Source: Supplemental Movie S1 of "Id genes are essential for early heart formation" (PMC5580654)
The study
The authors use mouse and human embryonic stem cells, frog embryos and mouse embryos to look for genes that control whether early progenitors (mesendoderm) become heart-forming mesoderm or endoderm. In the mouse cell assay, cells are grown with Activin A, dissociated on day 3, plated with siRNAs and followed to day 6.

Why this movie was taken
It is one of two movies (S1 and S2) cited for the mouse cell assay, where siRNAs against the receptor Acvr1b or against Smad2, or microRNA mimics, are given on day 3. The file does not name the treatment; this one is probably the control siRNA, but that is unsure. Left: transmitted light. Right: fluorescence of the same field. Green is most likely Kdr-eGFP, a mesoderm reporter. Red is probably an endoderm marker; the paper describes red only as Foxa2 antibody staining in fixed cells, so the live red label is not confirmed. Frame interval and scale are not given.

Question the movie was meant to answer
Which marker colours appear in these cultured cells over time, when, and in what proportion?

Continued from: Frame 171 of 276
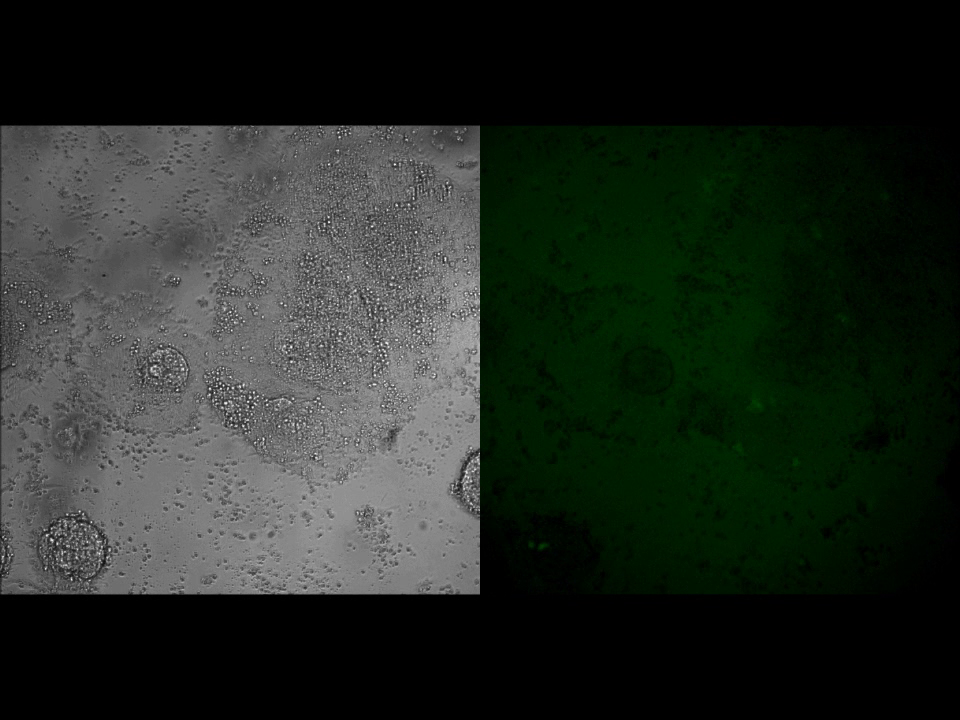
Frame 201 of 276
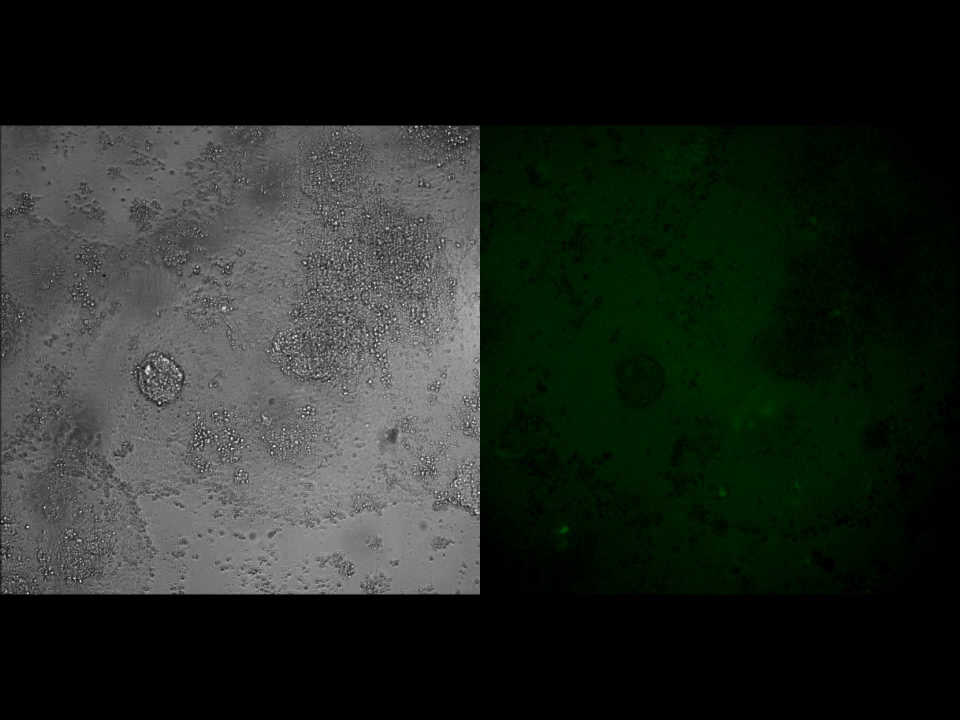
The separate skirts now join into one sheet that advances across the dish as a continuous front. Loose rounded cells collect along its leading edge, as if swept up, while the smoother layer behind keeps its continuity, so edge cells probably pull through integrins while cell junctions hold the sheet together. The lower middle mound sinks almost flat. The lower-left aggregate loses its rim and spreads quickly, followed by the right-edge one.

Spreading is not uniform: the mid-left core becomes rounder and sharper-edged on the sheet, so its cells probably remain more cohesive. The rounded cells of the upper sheet gather into dense patches instead of thinning evenly.

The reporter-positive group near the former lower middle mound loosens into several weaker points, one bright cell shifts gradually toward the advancing edge, and the lower-left spots brighten and draw together as their aggregate flattens. The seam point, now inside the gathering upper cells, also brightens for a time. Kdr-eGFP therefore remains confined to few cells, each changing differently, with no abrupt switch-on accompanying spreading; the second label's channel is still blank.

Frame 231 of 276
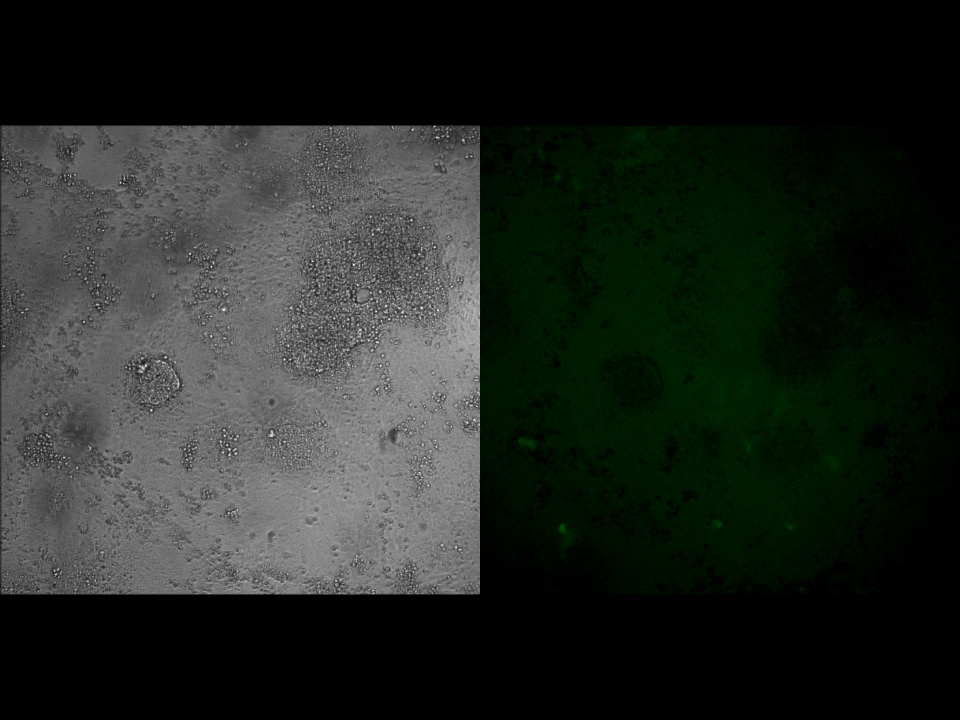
The sheet is closing over the remaining open dish, while its rounded cells gather into denser islands. The leading edge advances fairly steadily, pushing its line of loose cells ahead until it leaves the view. A reporter-positive spot behind it moves the same way but only about half as far, suggesting that the inner sheet is drawn along and stretched by pulling near the edge.

The upper island instead tightens: its lower tip draws back, its edges sharpen and nearby smooth sheet becomes clearer. Cohesion or contraction probably gathers these cells, although loss of loose cells could contribute. A small rounded opening becomes clear inside it, perhaps a lumen or simply a gap. The mid-left core's rim loosens, so its greater cohesion was probably temporary.

A reporter-positive pair near the left edge brightens and persists, new points appear toward the upper edge of the sheet beside the old loose patch, the scattered central group grows fainter, and the seam point in the upper island fades. Distinct spots rise from about seven to about twelve, partly because the medium glow keeps falling. Kdr-eGFP is therefore probably on in several small, changing groups rather than spreading through the sheet; most cells remain negative and the second label's channel stays blank.

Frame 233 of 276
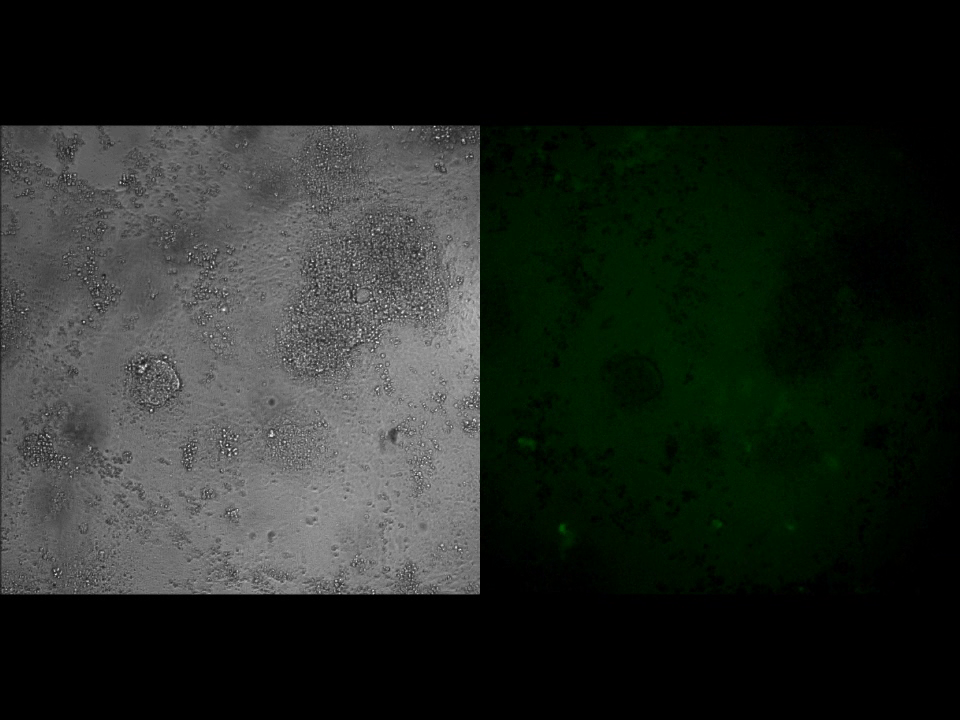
Nothing biological changes here: the movie repeats the picture from frame 231, so this pair cannot show whether spreading or tightening has slowed.

The same few reporter-positive groups are therefore visible, near the left edge, in the former lower-left aggregate, toward the upper edge and scattered below the upper island.

A weak patch of signal inside the otherwise dark upper island coincides with its small rounded opening. It is two to five times brighter than the cells around it but only as bright as the thin sheet beside the island, and it lies just above where the old seam point faded. It is therefore probably medium glow showing through a gap or fluid-filled space, rather than mesoderm cells, although a few dim Kdr-eGFP cells there cannot be excluded. Most cells remain negative.

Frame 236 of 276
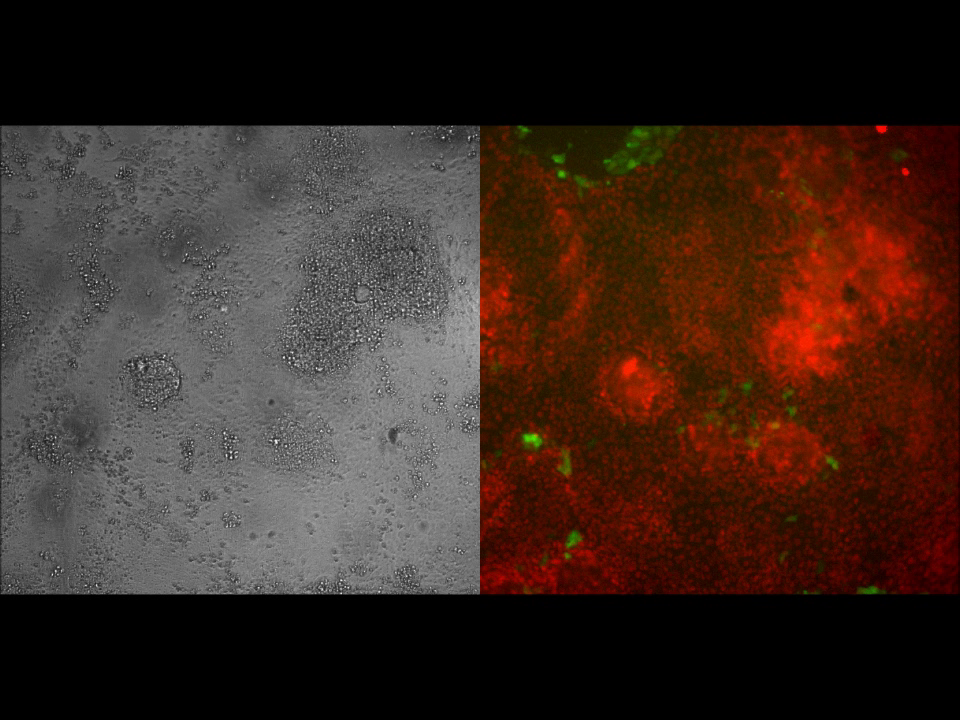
The cells did not change fate at this step. The second label, whose channel was blank until now, appears at once across the whole sheet, the medium glow with its aggregate shadows disappears, and nearly all known Kdr-eGFP groups brighten together, while the islands and mid-left core keep their places. No promoter switches on that uniformly; a washed, probably fixed and antibody-stained endpoint of the same field explains it best, and Foxa2 would fit. Kdr-eGFP cells were probably undercounted before, because the medium glow hid dim ones. One bright spot near the old front is missing, perhaps a loose cell lost in washing.

The second label marks most of the sheet as small, round, closely packed units that look like nuclei, and is strongest in the upper island and mid-left core, where stacked cells may simply add signal. If it is Foxa2, endoderm predominates. Kdr-eGFP cells form small clusters covering about 2 to 3 percent of the field. The large cluster at the upper edge borders an oval patch with little of either label and itself shows little of the second one; it lies where the old loose patch had drifted. The scattered cells below the upper island overlie labelled sheet, so co-expression there cannot be judged.

The island's opening has much less of both labels than its surroundings, supporting a gap or lumen.

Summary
These mouse embryonic stem cells, grown in Activin A, probably signal through Acvr1b and Smad2, which in other work bias progenitors between mesoderm and endoderm. That signalling is not visible here, so the movie shows tissue behaviour and reporters. The file holds 48 distinct pictures, each shown for about five frames and the last from 236 to 276; if they span day 3 to day 6, they are about 1.5 hours apart. Fluorescence runs one or two pictures ahead of transmitted light through the aggregate stage.

From frame 1 to about 121, the cells form floating or weakly attached aggregates that grow and fuse. Contact widens, notches fill and outlines smooth, as expected if cadherin adhesion works with cortical tension. From about 126, and clearly by 146, the large aggregates flatten onto the dish, probably as integrin adhesion overcomes cohesion. By 201, most have joined into a sheet whose front pushes loose cells ahead, and by 231 rounded cells are tightening into dense islands.

Candidate Kdr-eGFP cells appear at 116 to 126, persist, and become a few more, always in small groups. The second label is seen only in the last picture.

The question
The movie answers this partly. Kdr-eGFP is not detectable in compact aggregates at frames 1 to 111. A point on the rim of the upper-right body brightens from 116 to 131, then loosens into a patch that can be followed to the place of the large Kdr-eGFP cluster at the upper edge at 236. About seven distinct spots are present at 171 and twelve at 211 to 231, with no field-wide switch-on. In the last picture, Kdr-eGFP cells cover about 2 to 3 percent of the field and the second label most of the sheet. The large upper-edge cluster has little of the second label; elsewhere overlap cannot be resolved.

The second channel is blank in every earlier picture, so its onset cannot be timed. A washed, stained endpoint of the same field is the likely explanation, and the nucleus-like grain fits Foxa2. If so, endoderm predominates.

The companion movie S2, whose treatment is also unnamed, gains its second label only in the last picture too. There Kdr-eGFP becomes widespread (about 4 to 21 percent of the field in the last live picture, depending on the threshold, against about 1 percent here), and the second label is confined to bounded patches largely separate from it. So the second label is not a general cell stain. This contrast fits this movie being the control and S2 a knockdown of the Activin pathway, but without named treatments it cannot prove a role for Acvr1b or Smad2.

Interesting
Aggregates switch from fusing to spreading between about 121 and 146, before reporter cells are numerous. In S2, several aggregates spread earlier, by about 76 to 111, also before its reporter becomes widespread. The switch is clear, its cause is not: cells may gain integrin adhesion or loosen cadherin contacts. In mouse gastrulation, endoderm progenitors keep E-cadherin while mesoderm cells lose it [PMC8277579]. Blocking integrin β1, imaging E-cadherin and varying the dish coating would test this.

Kdr-eGFP cells occur in groups, and the large upper-edge group seems to trace back to one early rim spot. Grouping could reflect shared ancestry, neighbour signalling or sorting; I am fairly sure of the grouping and of the patch's path, but not that its cells descend from that spot. Mosaic clonal labelling with tracking, plus phospho-Smad2 staining, would separate these.

The upper island gathers strongly labelled cells around an opening that is clear from about 211 and has little of either label at 236. It could be an epithelial lumen, perhaps in early endoderm, or merely a gap; I am confident of the opening but not of polarity. Confocal sections stained for ZO-1, podocalyxin and Foxa2, with nuclear counts to correct for cell stacking, would decide.

